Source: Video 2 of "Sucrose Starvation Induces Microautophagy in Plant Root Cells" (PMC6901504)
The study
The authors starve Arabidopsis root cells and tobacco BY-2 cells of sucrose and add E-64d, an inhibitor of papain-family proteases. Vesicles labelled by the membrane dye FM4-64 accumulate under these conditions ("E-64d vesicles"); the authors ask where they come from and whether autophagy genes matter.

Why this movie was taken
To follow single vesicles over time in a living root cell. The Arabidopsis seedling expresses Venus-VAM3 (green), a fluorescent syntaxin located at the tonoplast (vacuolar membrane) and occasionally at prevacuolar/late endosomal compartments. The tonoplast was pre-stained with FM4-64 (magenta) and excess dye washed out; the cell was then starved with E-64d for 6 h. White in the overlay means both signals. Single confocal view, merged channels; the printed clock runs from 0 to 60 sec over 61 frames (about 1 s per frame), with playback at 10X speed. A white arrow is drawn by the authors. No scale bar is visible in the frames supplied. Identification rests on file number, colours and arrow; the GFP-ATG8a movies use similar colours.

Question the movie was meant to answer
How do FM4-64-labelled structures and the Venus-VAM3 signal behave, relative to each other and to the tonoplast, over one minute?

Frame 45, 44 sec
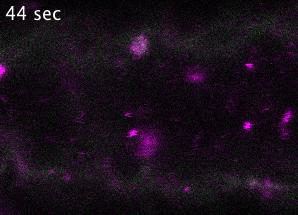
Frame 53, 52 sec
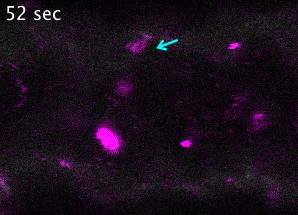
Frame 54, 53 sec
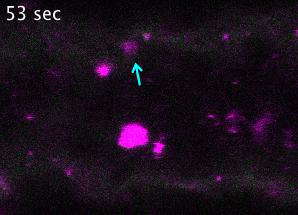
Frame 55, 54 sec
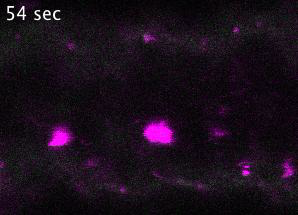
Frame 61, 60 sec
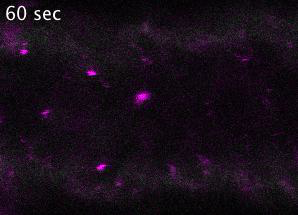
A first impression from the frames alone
A hollow double-labelled sphere becomes a small VAM3-containing spot and a separate FM4-64 body with no clear VAM3. Seen: at 47-48 sec both markers form a rim around a dim centre. At 49 sec VAM3 shrinks to a wall-facing crescent, and by 50 sec a small double-labelled spot adjoins a compact FM4-64 body without clear VAM3. A gap parts them at 51 and 53 sec, and the body is no longer distinct at 54 sec. The sphere had held its place for about 47 sec, so a quick split is unusual, and its VAM3 falls far faster than that of nearby tonoplast. Inference: tonoplast may pinch inward and leave its SNARE behind, or a late endosome or autophagic compartment may fuse so that VAM3 spreads into the tonoplast and an inner vesicle emerges. A rim with a dim centre turning into a compact body implies collapse, crumpling or release of unresolved contents, which simple budding of a sphere would not predict. Defocus plus an unrelated vesicle remains possible.

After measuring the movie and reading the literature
Vacuole vesicle leaves its membrane marker behind
In one event in one starved root cell, a small sphere at the vacuole membrane carrying two labels disappears within about two seconds as a body carrying only the dye moves off and a small two-label spot stays; the authors already show this event, and whether the body came from the sphere is not proven.

What could not be tested comes first. The movie is one optical plane, so defocus cannot be excluded. The event was seen once. Whether lost VAM3 spreads into the tonoplast could not be measured above drift.

Plant cells starved of sugar with a protease inhibitor fill their vacuole with dye-labelled vesicles. The authors argue these are pinched from the vacuole membrane (tonoplast), leaving tonoplast proteins such as VAM3 behind. This movie is the time-lapse they cite for the release.

The described event is in the pixels (1 of 1). A sphere about 1 µm across sits at the tonoplast carrying VAM3 and FM4-64. In frame 50 its VAM3 becomes a wall-facing crescent; by frame 52 only a small double-labelled spot remains, with about 16-18% of the VAM3. A dye body with little or no VAM3 lies beside it for four frames. The drop is local. The body leaves, returns to touch the spot at 52 s, and is gone at 54 s. One part is weaker than stated: the dim centre comes and goes, clear in 4 of 28 frames, so 'hollow becomes compact' is not evidence of collapse.

This is the paper's own result. Text and Fig 6C report a double-labelled vesicle from which only FM4-64 membrane is released; the remnant spot is visible though not named. The proposed protein-excluding domain is in the Discussion and has yeast precedents.

Earlier frames, before Fig 6C begins, add one detail. The sphere's dye rises from 19.8k to 24.4k to 29.6k while its VAM3 and the tonoplast's dye stay flat. Bright bodies overlap it at 36 and 38 s. So the body may be picked-up material, or membrane enriched before budding. Against capture, dye returned to baseline after the first overlap and the second step has no visible arrival.

Against the split itself: the other double-labelled ring in this movie vanishes without release, about 35-40% of the dye is unaccounted for, and 3 of 3 rings in the 5 s Video 3 stay stable. A passing body lingers four frames in 1 of 2,204 windows at other tonoplast sites with the original settings, but in up to 6% with looser ones, and the authors chose this event.

Verdict: observation confirmed, already the source paper's example, mechanism unproven. The dye rise is an unreported detail worth testing with z-stacks, not a finding.

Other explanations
1. Defocus plus an unrelated lingering body: 0.3. For: second ring disappears without release, FM4-64 is not recovered, the spot keeps the sphere's label ratio, and looser chance tests give up to 6% of windows. Against: flanking tonoplast does not change with the event, the body appears just as VAM3 becomes a crescent, and strict chance is 1 of 2,204.
2. Captured luminal body later released (one route within the 0.6): 0.2. For: bright bodies overlap the sphere in frames 37 and 39, FM4-64 then steps up with VAM3 flat, first-step excess is strongest at the centre (ratio 3.2 against about 2.3), and the total excess, about 9.8k, is of the order of the body (about 14-16k). Against: FM4-64 was at baseline in frame 38; frame 18 also had an overlap and no lasting gain; overlap in one plane is not contact; the second step has no visible arrival; in frame 49 FM4-64 is a rim matching VAM3.
3. Late endosome or autophagic compartment fusing with the tonoplast and releasing an inner vesicle (another route): 0.05-0.1. For: VAM3 can mark such compartments. Against: no lumen dye, no measurable VAM3 spread, and similar rings are stable in Video 3.
4. Bleaching or codec artefact: under 0.05. VAM3 bleaches slowly, not in 2 s, and the drop is local. Chroma compression may distort the exact VAM3 value in the body.

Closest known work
Nearest, PMC6901504 (opened; source): same event and reading. Left as new: the FM4-64 rise before the split, the later fate of the body, and the numbers.
PMC7226842 (opened; plant microautophagy review): E-64d vesicles come from tonoplast by microautophagy; the passages read show no FM4-64 loading or remnant spot.
PMC10533490 (opened): heat-stressed yeast; Vph1-GFP is greater at the neck of vacuolar invaginations than inside, and Hfl1 foci sit at necks. Same idea of protein held back at the neck; different organism and stress.
PMC5462540 (opened): yeast raft-like vacuolar domains exclude Vph1 and engulf lipid droplets; freeze-fracture electron microscopy in the passages read, no live release.
PMC7542719 and PMC8894768 (not opened; abstracts): ESCRT in yeast microautophagy, and maize aleurone microautophagy.

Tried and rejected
VAM3 transfer to adjacent tonoplast: annulus +1.8k, but control bands drift by -2.6k to +2.0k, so not testable.
Rim-to-compact collapse as special: rejected, dim centre intermittent.
Chance passer: first test gave 0 four-frame runs at 14 px at upper sites. The wider test weakened this: lower tonoplast gives runs, and looser settings give up to 6%. The event is positive in frames 51-54 in all settings; frame 55 is also called positive there because of the remnant spot, not the body.
Global focus or brightness change as the cause of the FM4-64 rise: tonoplast FM4-64 flat. A z-shift of the sphere alone is not excluded.
First fixed-step tracker wandered off the sphere; replaced by the centroid tracker.
Replication: not found in Video 3, which is only 5 s.

